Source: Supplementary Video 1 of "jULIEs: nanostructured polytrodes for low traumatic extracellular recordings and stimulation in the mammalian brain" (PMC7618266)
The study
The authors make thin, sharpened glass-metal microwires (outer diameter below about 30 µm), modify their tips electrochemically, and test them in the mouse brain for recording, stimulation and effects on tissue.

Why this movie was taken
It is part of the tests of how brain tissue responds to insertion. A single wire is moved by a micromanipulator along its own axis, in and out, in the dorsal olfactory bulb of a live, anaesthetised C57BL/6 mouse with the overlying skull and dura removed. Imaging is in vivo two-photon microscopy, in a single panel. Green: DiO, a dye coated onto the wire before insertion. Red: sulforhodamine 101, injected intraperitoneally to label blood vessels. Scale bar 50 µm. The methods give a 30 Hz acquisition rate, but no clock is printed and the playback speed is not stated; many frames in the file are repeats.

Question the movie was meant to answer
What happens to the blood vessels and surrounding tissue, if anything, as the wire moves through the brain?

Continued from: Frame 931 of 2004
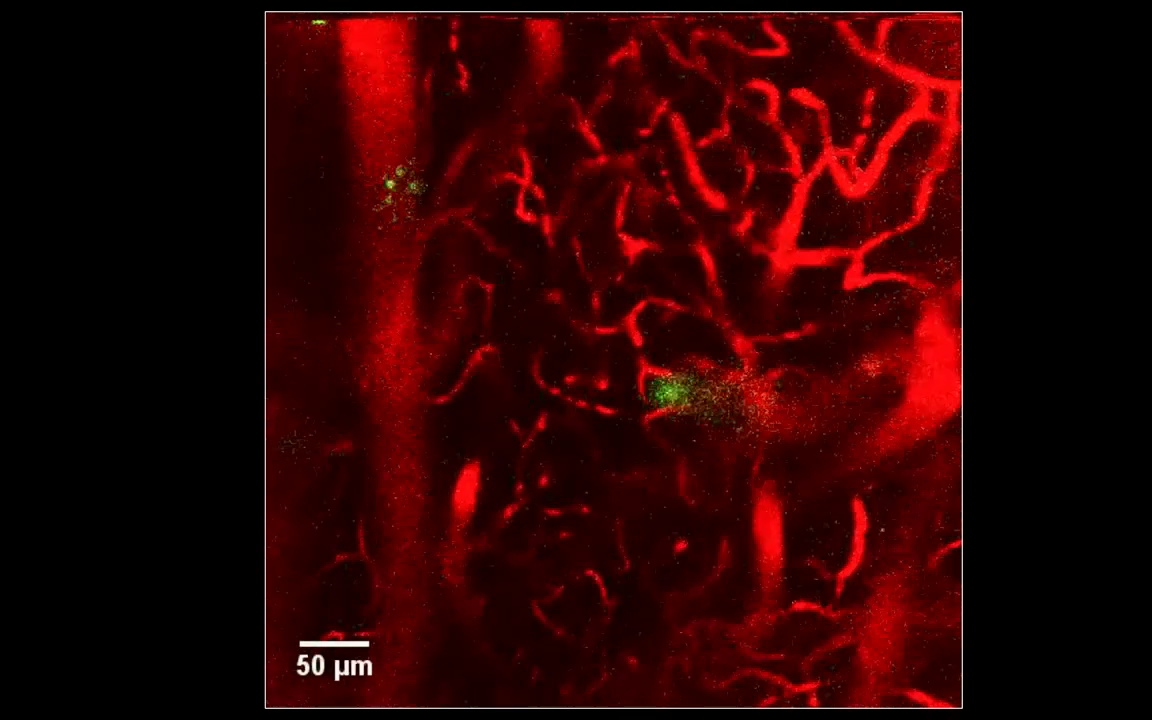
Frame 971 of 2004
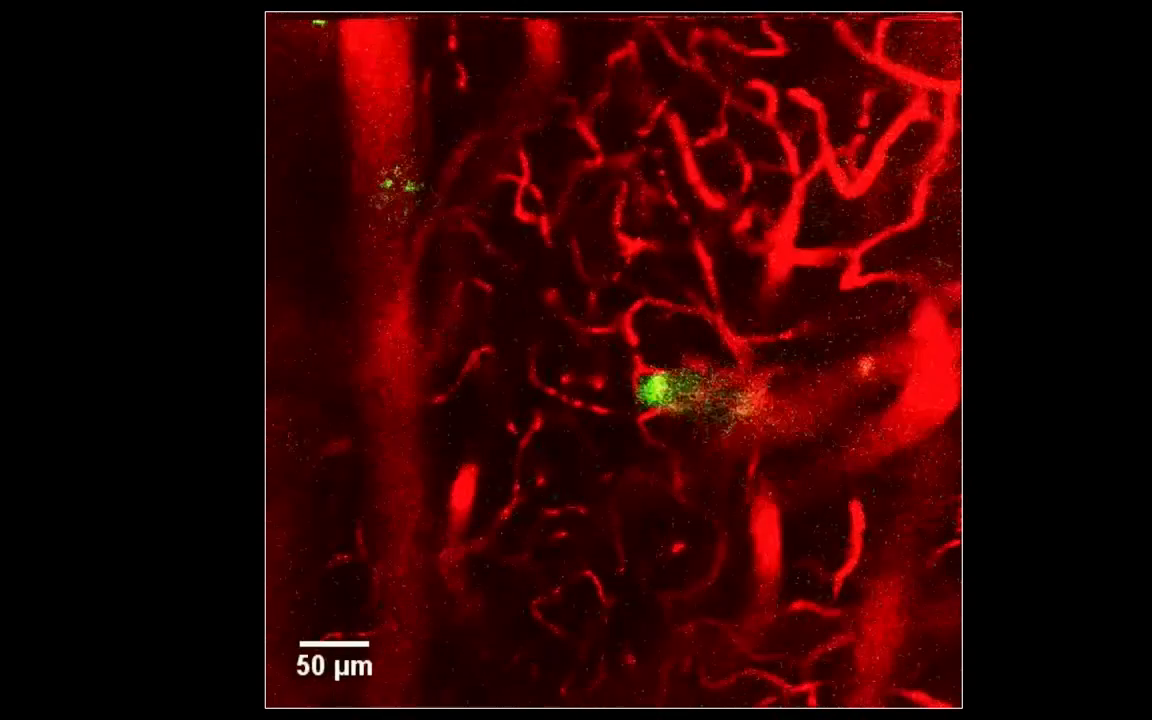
The wire is sliding back in, slowly, and the capillary fork at its tip stays filled as the tip presses into it. The DiO-bright end advances toward the long vessel by roughly 8–10 µm, and the mixed-signal patch moves with it. Vessels next to the wire shift 3–4 µm the same way, those well to the side about 1.5–2 µm, and those beyond the wire's far end less than 1 µm. This fall-off points to drag from the shaft rather than brain motion: at the start of a stroke the neuropil clings and stretches. The brightening tip coating fits a tip moving further into the plane.

DiO now overlaps the fork, obscuring its upper arm, while the lower arm becomes continuous with a descending capillary. The oblique vessel above the wire also joins the arch more clearly. Distant capillaries appear and fade too, so the dragged tissue has probably changed depth rather than perfusion.

The plasma-signal band behind the dye brightens by about a quarter as the tissue shifts. It leads into the wide vessel and keeps its outline, so it is probably an out-of-focus branch brought closer to the plane, though a small leak cannot be excluded.

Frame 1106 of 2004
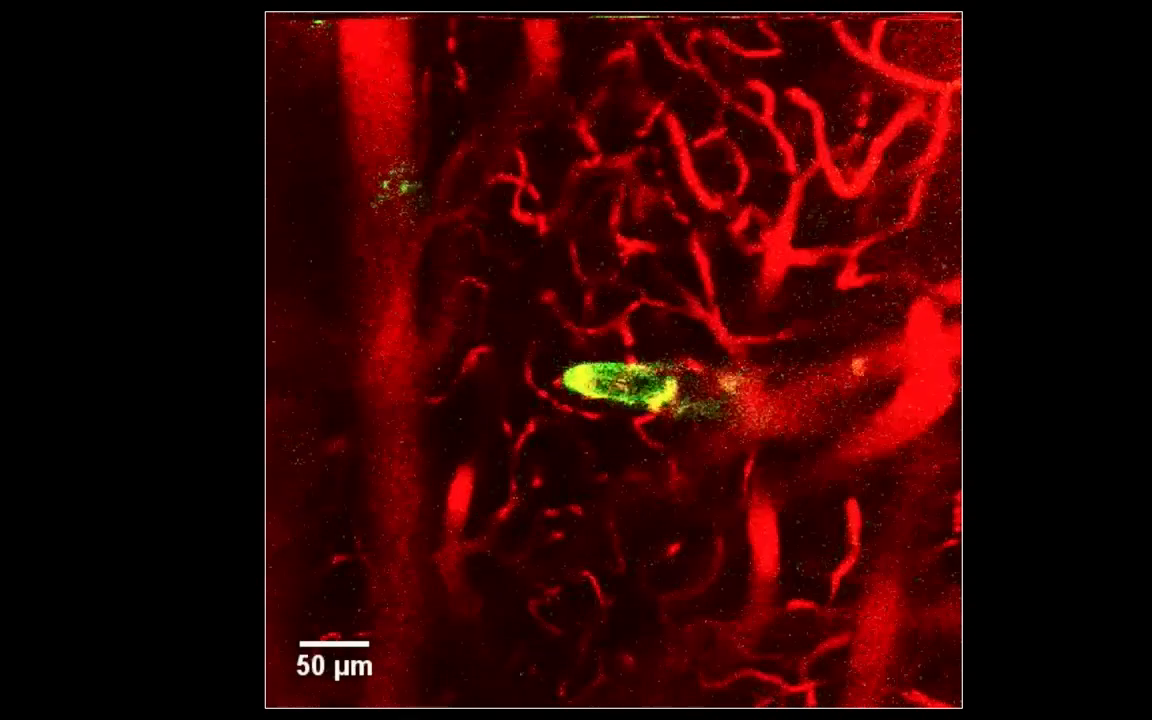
The wire is being inserted again, and the capillaries give way around it without visibly tearing. The DiO-bright end advances fairly steadily by roughly 50–55 µm toward the long vessel, and the mixed-signal patch behind it keeps pace. The coating again forms a hollow rim around an unlabelled core, as expected for an oblique cut through a coated shaft.

The fork's lower arm and the capillary above it stay filled as the shaft crosses between them. Vessels beside the wire shift about 3–4 µm the same way, those to the side about 2 µm, and those beyond its far end almost nothing. Most of the shift comes early although the wire advances steadily. So the neuropil is dragged a little and then slips, as it did after the earlier reversal. Ahead, the tip covers two short capillary spots, whose fate is hidden, but a curved capillary still skirts it. The tissue perhaps parts along an existing track.

Plasma-channel signal rises where DiO is brightest, supporting spillover. The diffuse band behind the wire keeps its brightness without clear outward spread, favouring an out-of-focus branch over a leak.

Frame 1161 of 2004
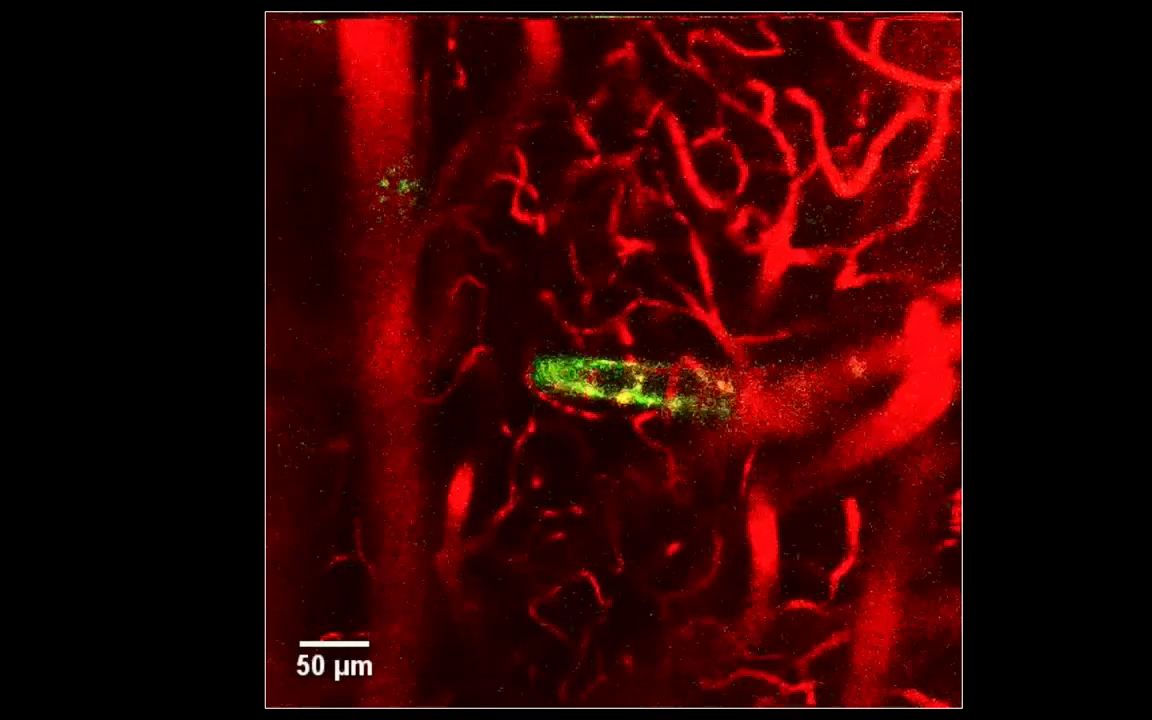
The wire keeps going in and the capillaries still give way around it. Up to frame 1152 the mixed-signal patch rides toward the long vessel by roughly 15–20 µm while vessels next to the wire shift less than 1 µm. As the patch moves off, a short capillary crossing the outline is uncovered, filled and nearly stationary, so it was masked by dye rather than cut or dragged.

The DiO end reaches the curved capillary that skirted it. That vessel's lower limb remains filled along the wire's edge, but its upper limb fades and may be compressed, pushed out of plane or hidden. The end also loses its bright cap while the hollow outline lengthens. The true tip has probably passed below the plane, leaving an oblique cut through the shaft.

From frame 1153 the file replays its opening footage, so the last frames are not a new observation. The join is smooth: wire, dye patches and vessels match frame 1 with vessels within about 1 µm. The footage before and after it may therefore be one continuous insertion, with this part leading into the movie's first frames. The plasma-signal band behind the wire does not spread before the join, so there is no visible bleed here.

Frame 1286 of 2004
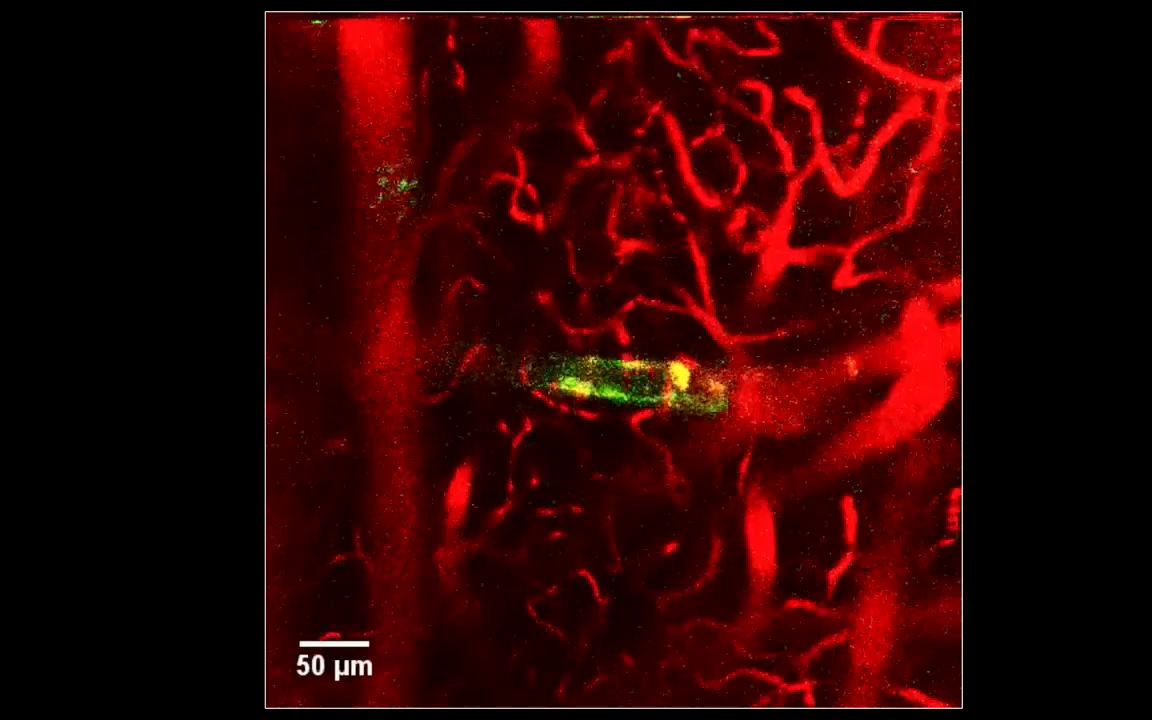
This is the movie's early inward stroke shown again (a replay of frames 9–134), so it repeats that evidence rather than testing the tissue a second time. The coating slides toward the long vessel by roughly 75–80 µm, while vessels shift only about 1–2 µm the same way. The neuropil was already stretched in the direction of travel, so further drag adds little and the shaft slips.

The coating comes into focus behind the capillary fork and fades ahead. A diffuse mixed-signal patch sharpens into a compact, DiO-rich spot as it leaves the blurred plasma band, while faint DiO spreads to the oblique vessel near the long vessel and then dims. This fits a tilted shaft carrying the tip deeper, below the plane.

The beaded capillary crossing the shaft stays visible in place until the DiO-rich spot partly masks it. The curved capillary's lower limb remains filled, and part of its upper limb shows again as the dye dims, so it was probably hidden rather than torn. The oblique vessel remains too, and the plasma band does not spread, giving no sign of bleeding in this plane.

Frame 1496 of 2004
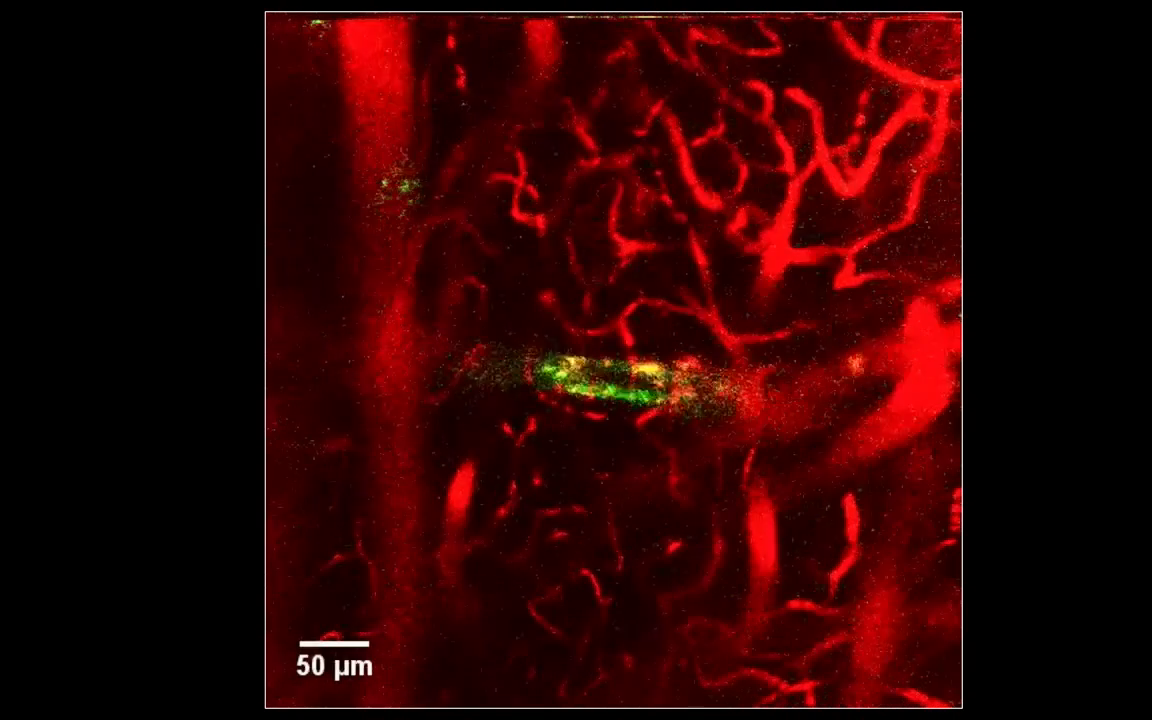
Still in replayed footage (frames 134–344), the wire finishes its inward stroke, stops and starts to reverse, with the circulation beside it still filled. DiO patches slide toward the long vessel by roughly 80–85 µm in total, slowing to rest. The nearest vessels creep about 2 µm farther in the direction of travel and then stay at that limit while the shaft keeps moving past them, which indicates slip.

In the last 15–20 frames those vessels spring back about 3 µm, distant ones about half as far, while the wire itself has moved back only about 4 µm. This is probably early withdrawal with the tissue unloading elastically as it clings to the shaft, since brain motion should not be strongest beside the wire.

The hook-shaped vessel stays filled across the shaft as the bright DiO-rich spot slides off it, until trailing mixed-signal dye partly obscures it again. It was masked, not cut. The beaded capillary along the wire's edge also holds.

The oblique vessel near the long vessel breaks up, while a distant curved vessel gains continuity. A depth shift fits best, though local compression remains possible. The plasma-signal band behind the wire does not spread.

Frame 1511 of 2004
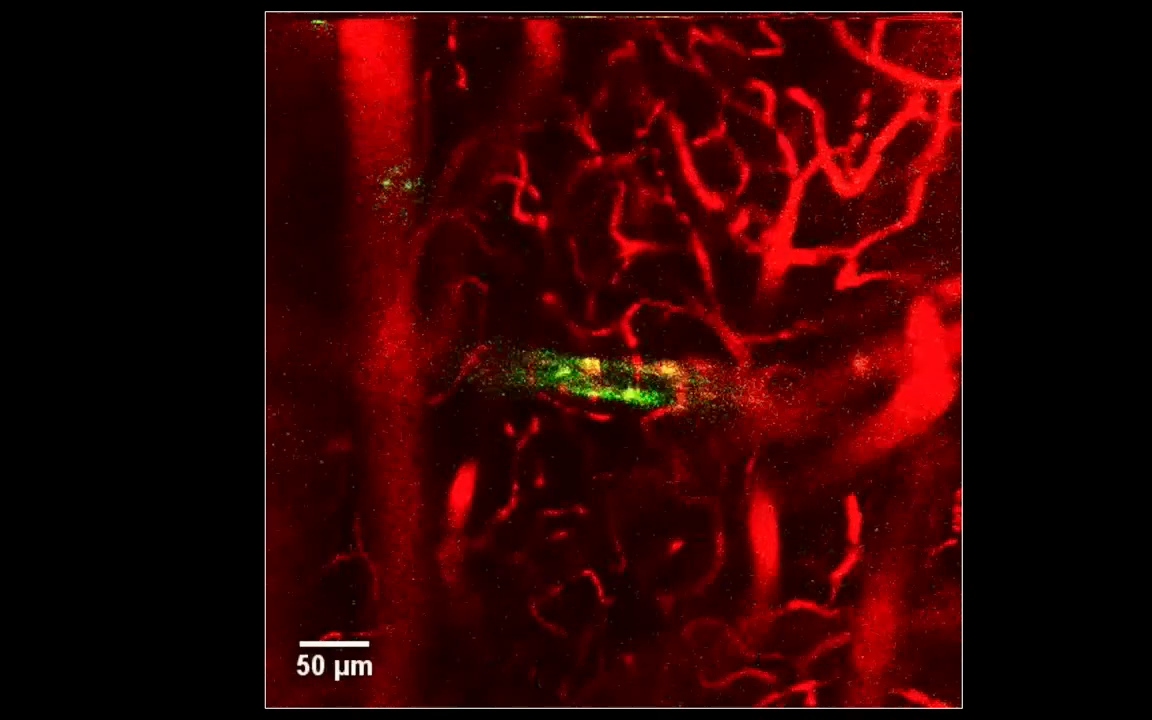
The wire has reversed and is starting to withdraw, in a replay of frames 344–359, and the capillaries follow for a few micrometres before it slips past. The DiO patches barely move at first, then slide together away from the long vessel by roughly 10–12 µm. Vessels beside the wire shift about 2 µm the same way, those to the side about 1.5 µm, and those beyond the wire's far end much less. That gradient fits an elastic pull transmitted from the shaft, with the neuropil unloading before the shaft slips fully.

The crossing capillary, hidden under a mixed-signal patch, shows again below the arch once the patch moves off it, and the hook-shaped vessel stands out along its edge. Both remain filled. Because the footage is repeated, this is the same reversal seen before and not survival of a second one.

The oblique vessel near the long vessel becomes more continuous, so its earlier break was reversible. Small vessels off the path also sharpen or fade, favouring a depth shift over released compression. The plasma-signal band dims and does not spread, so no bleed is visible in this plane.

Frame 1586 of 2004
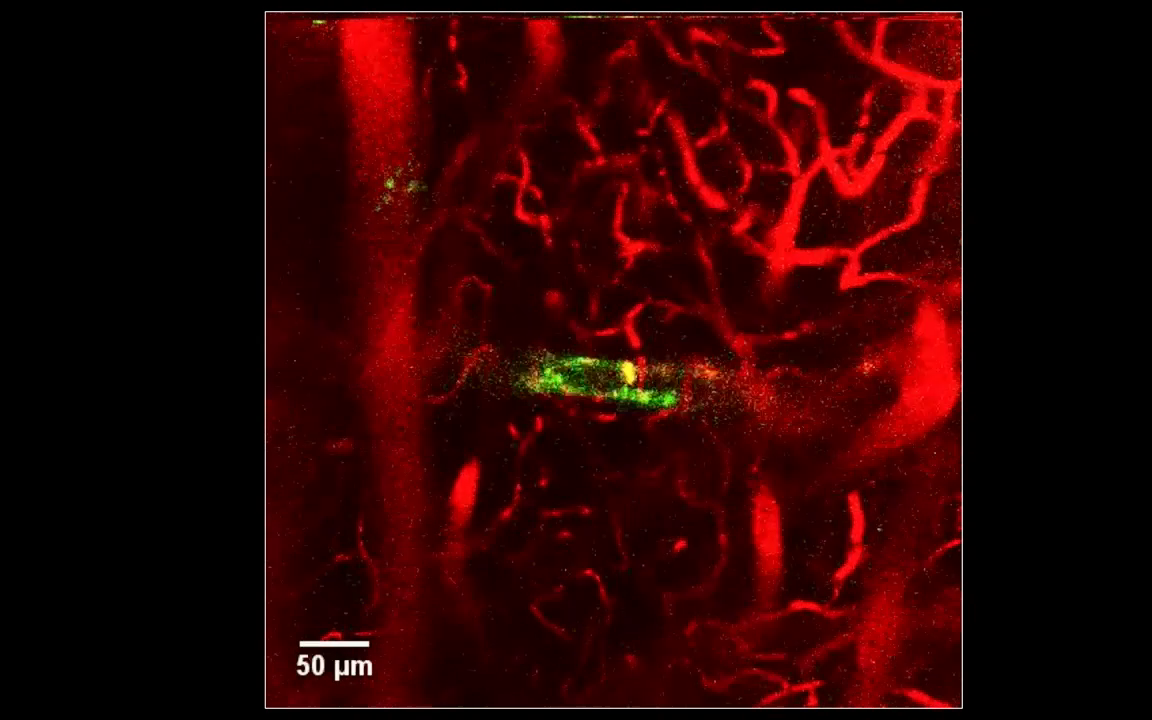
The wire keeps withdrawing at a fairly steady pace (frames 359–434 replayed), and the capillaries mostly stay behind as the shaft slips past them. Three DiO-marked patches slide together away from the long vessel by roughly 30 µm, while vessels beside the wire shift about 2–3 µm, those to the side about 1.5 µm and the farthest ones hardly at all. The tissue therefore still yields to drag, but takes a smaller share of the wire's motion than at the turn.

The leading mixed-signal patch brightens and reaches the crossing capillary, which stays filled beside it. The trailing patch moves off the hook-shaped vessel and dims toward the plasma band. The hook's upper part then looks thinner and fainter, so some of its earlier brightness was probably dye spillover; slight compression is also possible.

The DiO fades near the oblique vessel by the long vessel, which now shows as a continuous curve. The long capillary joining the arch sharpens and then dims, favouring a depth shift as the tissue is pulled. The plasma band dims further and does not spread, so no bleed is visible in this plane.

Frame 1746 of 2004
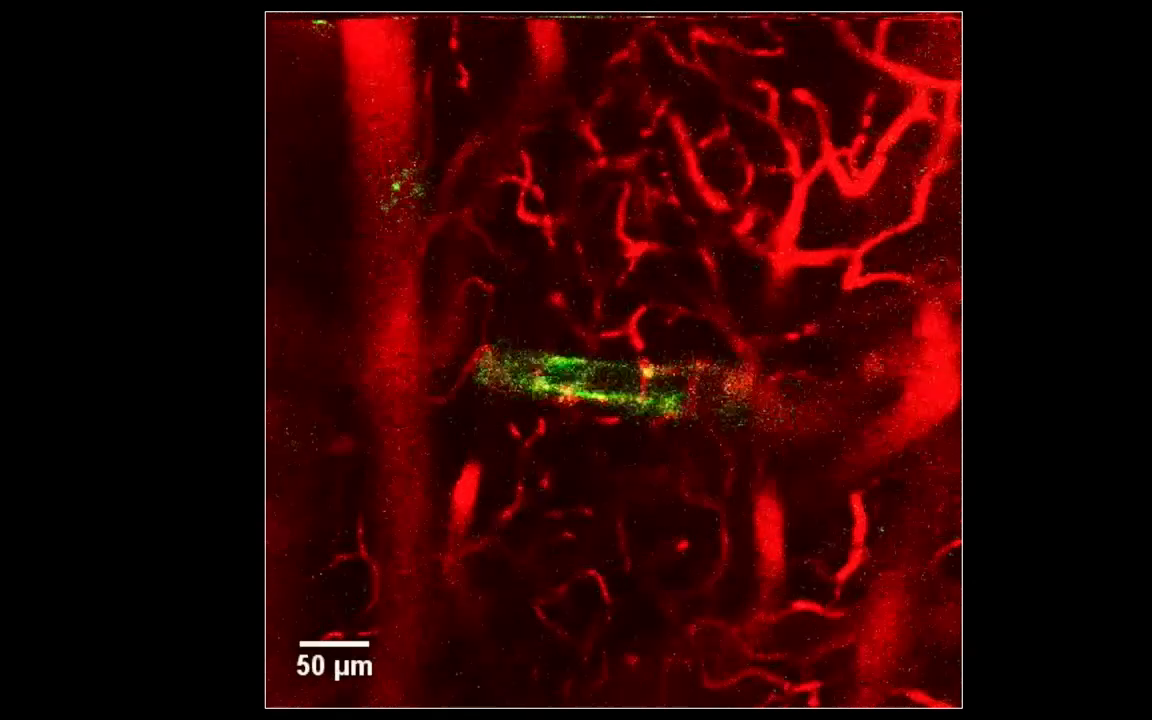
The wire keeps withdrawing, slightly faster late on, and the crossing capillary stays filled as the coating passes; this replays frames 434–594. The brightest mixed-signal patch slides away from the long vessel by roughly 80 µm, while that capillary and its neighbours shift only about 2 µm the same way and the farthest vessels less. The tissue's displacement is levelling off, as expected once the shaft slips freely.

The patch moves over the capillary early and leaves it filled on the other side. It then masks the hook-shaped vessel and blurs near the plasma band, as expected if that part of the shaft rises out of the plane.

DiO at the opposite end reappears near the oblique vessel although the coating moves away from it, then forms a blunter end that begins to retreat. The tip is probably rising back into the plane.

The loop near the long vessel and a capillary above the wire become more continuous, while a branch beyond the arch breaks up, so a depth shift remains likelier than vessel damage. No plasma haze spreads. The capillary's survival was already seen in this same footage and does not count as another pass.

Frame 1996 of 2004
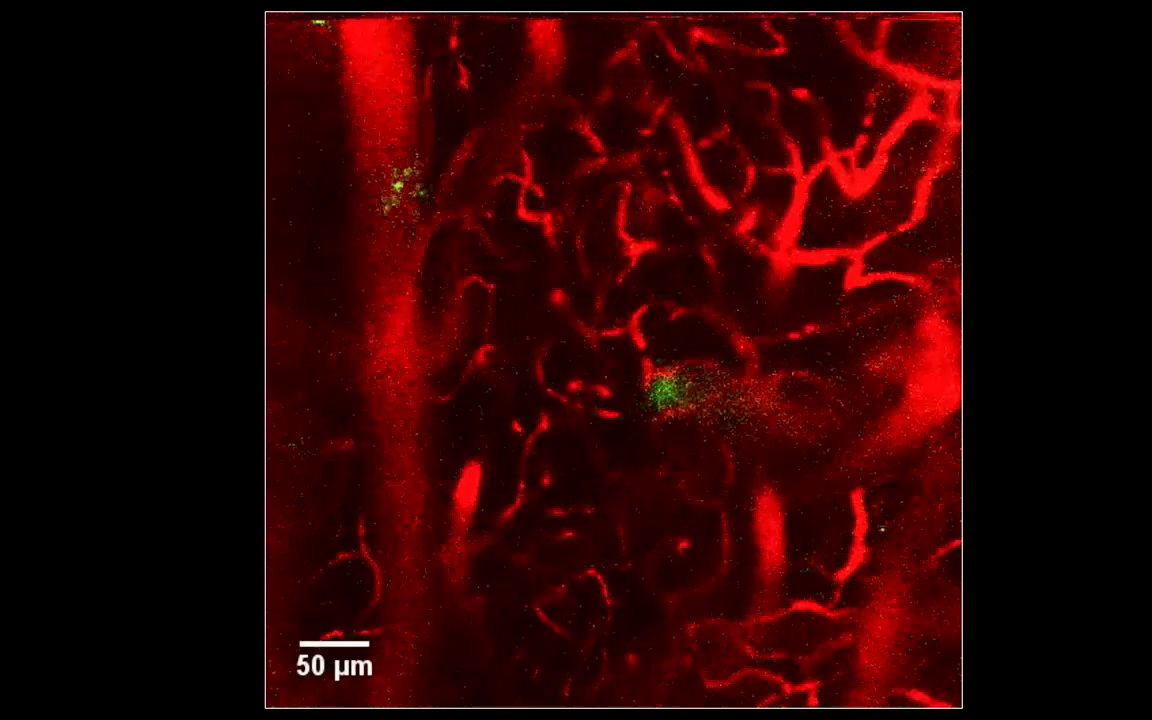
The wire completes its withdrawal, and the vessels it had covered reappear behind the tip, still filled. These are frames 594–844 shown again, so they repeat the earlier withdrawal and do not add a second one. The DiO-marked end retreats by roughly 120 µm, faster at first and then slowing. It condenses into a bright, rounded cap as the tip probably rises into the plane, then shrinks and dims as it leaves. Vessels beside the wire shift no more than about 1 µm overall, apart from brief field-wide excursions that are probably brain motion, so the shaft is slipping freely.

The oblique vessel near the long vessel is exposed first, followed by the thin curved capillary and the short capillary spots. They are filled beside the vacated path, so they were masked or pushed aside rather than destroyed. The crossing capillary's upper part also remains filled and within a few micrometres of its place, although residual DiO hides its lower end.

The vacated path holds no plasma pool, and the diffuse band behind the tip does not spread. The withdrawal therefore causes no visible rupture in this plane, probably because the compliant neuropil parts around the shaft and closes again. Flow, subtle barrier leakage, cell injury and deeper bleeding remain untested here.

